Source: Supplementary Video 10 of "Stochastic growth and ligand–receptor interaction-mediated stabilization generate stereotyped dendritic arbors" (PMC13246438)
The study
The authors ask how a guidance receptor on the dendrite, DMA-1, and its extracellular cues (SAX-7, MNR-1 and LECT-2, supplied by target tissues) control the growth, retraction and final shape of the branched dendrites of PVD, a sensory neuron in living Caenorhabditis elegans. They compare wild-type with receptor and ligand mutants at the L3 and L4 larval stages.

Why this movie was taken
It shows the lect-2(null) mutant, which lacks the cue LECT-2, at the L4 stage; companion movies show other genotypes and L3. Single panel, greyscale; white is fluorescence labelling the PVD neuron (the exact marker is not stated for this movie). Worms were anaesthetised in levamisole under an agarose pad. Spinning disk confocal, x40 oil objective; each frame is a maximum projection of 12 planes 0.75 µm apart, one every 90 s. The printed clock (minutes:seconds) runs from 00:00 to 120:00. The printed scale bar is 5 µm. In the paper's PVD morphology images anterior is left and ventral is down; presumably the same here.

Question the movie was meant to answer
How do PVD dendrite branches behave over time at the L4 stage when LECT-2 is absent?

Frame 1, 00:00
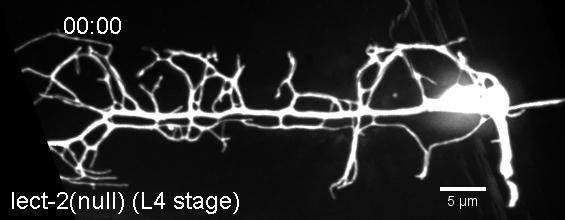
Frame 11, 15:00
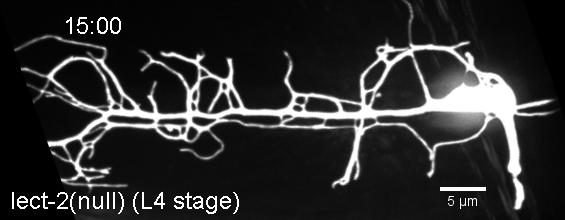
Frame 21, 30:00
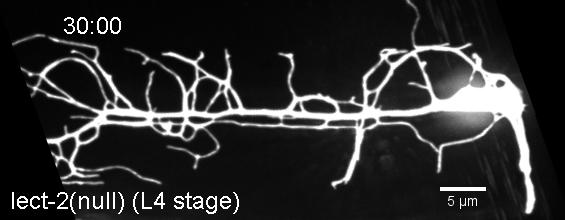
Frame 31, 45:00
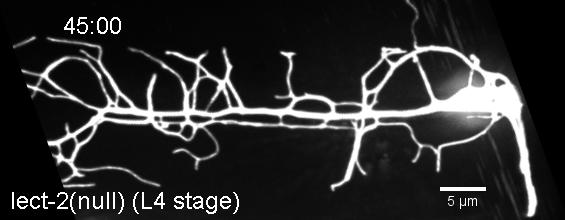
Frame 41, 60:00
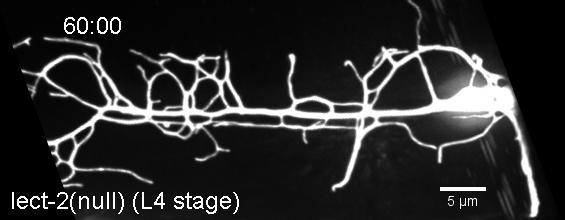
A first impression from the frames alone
Disordered branches still turn along the body axis at a similar distance from the primary, as if a tertiary line were still sensed. Several dorsal structures end or run along the axis at a similar height, roughly 6-7 µm from the primary: the top of the big arch by the soma, the mid-arbor cluster tops, the T-shaped end of the isolated twig (about 33:00-48:00) and the thin anterior neurite. Ventrally, the anterior extender runs along the axis and the stout branch hooks anteriorly at a similar distance. Wild-type tertiaries turn at the epidermis-muscle border, where SAX-7 is patterned. A residual positional cue, from SAX-7/MNR-1 alone or from physical confinement at the muscle edge, could therefore operate without LECT-2. The notes stress disorder and do not consider a shared limit.

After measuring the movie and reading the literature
Disordered dendrites often stop at one distance
In one worm lacking a dendrite guidance cue, most of the tangled upper branches of the PVD neuron stop or turn sideways about 7 micrometres from the main dendrite, and similar turns in one worm lacking the guidance receptor suggest that some other limit remains, though its nature is untested.

In wild-type worms, PVD's secondary branches grow towards the back or belly until they reach the edge of the body-wall muscle, then turn along the body as tertiary branches. SAX-7 and LECT-2 are enriched along that edge. Without LECT-2 the arbor is disordered. The first reader thought its branches still respect a common distance.

First, what is untested: no movie carries a muscle or SAX-7 marker, so that this distance is the muscle edge, and what causes the limit, are inferences.

Dorsally, the observation holds in this animal. In frames 1-59, little dendrite runs along the body at 3-5.5 µm from the primary (share 0.12-0.15), but 0.66 does at 6.5-7.5 µm and none beyond; branch ends pile up at 5.5-7.5 µm. Nine of twelve windows top out at 6.5-7.5 µm. The isolated twig's top stays at 6.3-7.6 µm in 59 of 59 frames, while its end repeatedly forms a T or side branch. Permuting heights does not reproduce the peak, though it rests on 17 short pieces. One thin neurite passes beyond. Ventrally there are too few structures to say.

Loss of focus is a fair worry, but the one twig tested stays bright almost to its end and stops abruptly, and defocus cannot bend a branch. A common branch length is not well excluded here, except that it does not predict turning.

The controls bear on cause. Similar turns occur in one dma-1(ΔLRR) animal, lacking the ligand-binding region, and one dma-1(null) animal, where three of three long dorsal structures have an axis-parallel part. In those animals signalling through DMA-1 is not needed. Against this, dma-1(null) has axis-parallel dendrite near 9.5 µm as well as 7, and two of five mutant movies do not show the line: lect-2(null) L3 (p=0.07) and sax-7(null) (p=0.86), whose branches seldom reach that far. A receptor-independent limit is my best explanation, at a little under even odds.

The source paper counts branch gain, loss, growth and retraction in lect-2(null), not stopping distance. Its dma-1(null) image has an unremarked rectangular branch. The nearest paper opened, PMC12680191, finds SAX-7 tracts far less covered by dendrites in ligand-free mutants; the lect-2 discovery paper says T-shaped tertiaries fail completely. Both allow only a weak residual line. What is left as new is that branches which do arrive may stop or turn there. The founding dma-1, sax-7 and mnr-1 papers were not read.

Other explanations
1. SAX-7/MNR-1 still signalling through DMA-1 without LECT-2 (first reader's main idea): 0.15. For: SAX-7 is patterned there and the sax-7 movie lacks the line. Against: axis-parallel turns at similar height in one dma-1(null) and one dma-1(ΔLRR) animal; the source says activation needs all three ligands. SAX-7 acting through another receptor is not excluded, and lect-2(null) could use a different mechanism from dma-1(null).
2. Branches leave the imaged depth (12 planes, 0.75 µm): 0.12 as the whole explanation. For: after the refocus at frame 60 the dorsal tops dim together, so the surface curves away. Against: in frames 23, 30 and 37 the twig stays bright (135-252) with no gradual fade to 6-6.5 µm (one value of 49 at 6.5 µm in frame 37) and reaches background by 7 µm; defocus cannot bend a branch; one neurite is followed beyond. Only one twig was tested.
3. Common branch length: 0.12. For: height and path CVs are nearly equal in this movie (0.25, 0.29), and also in sax-7(null) (0.23, 0.24) and lect-2 L3 (0.25, 0.27); the shortest paths equal the height. Against: tips at 6-7.5 µm have paths of 6.6-10.1 µm; in dma-1(ΔLRR) CVs are 0.22 and 0.45; a length limit does not predict turning.
4. Chance arrangement of a few long-lived branches: 0.16. For: one animal per movie, few independent structures, 2 of 5 mutant movies negative. Against: repetition in two other genotypes.
5. A nerve tract is a form of the best explanation; untested, as only PVD is labelled.

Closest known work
Nearest: PMC12680191 (opened). Ligand-free DMA-1 and lect-2, mnr-1 and triple nulls give disordered arbors; in dma-1(non-binding), SAX-7 tracts along the sublateral lines are far less covered by dendrites. Same: sublateral line as reference in a ligand-free state. What is left as new: whether dendrites that do arrive stop or turn there, in lect-2(null) and dma-1(null). Its result speaks against strong residual alignment.
PMC5079751 (opened): lect-2 discovery; says mutants completely fail to form T-shaped tertiaries, which also speaks against; LECT-2 lies at sublateral cords and muscle borders. No distances in the passages read.
PMC10546877 (opened): in wild type secondaries reach the epidermis-muscle border and form tertiaries; no residual line in the passages read.
PMC13246438 (source, opened).
PMC6451362, PMC12314657, PMC7252330 (not opened, abstracts only): epidermal or UNC-52 influences. The founding dma-1 (2012), sax-7 and mnr-1 (2013) papers did not come up in the searches and were not read; they could show it.

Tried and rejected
Depth truncation did not explain the one twig tested in frames 1-59. Path length against height did not separate the two ideas in this movie, sax-7 or lect-2 L3; it favours a height limit only in dma-1(ΔLRR) and slightly in dma-1(null) (0.20, 0.28). Frames 60-81 left out because of refocusing and shift. Ventral line: too few structures. sax-7 as a clean negative: rejected, since few of its branches reach 6 µm and the paper's still has axis-parallel runs. Not run: randomised turn angles per branch, and correction of the dma-1(null) heights for its wavy primary; no calls remain.

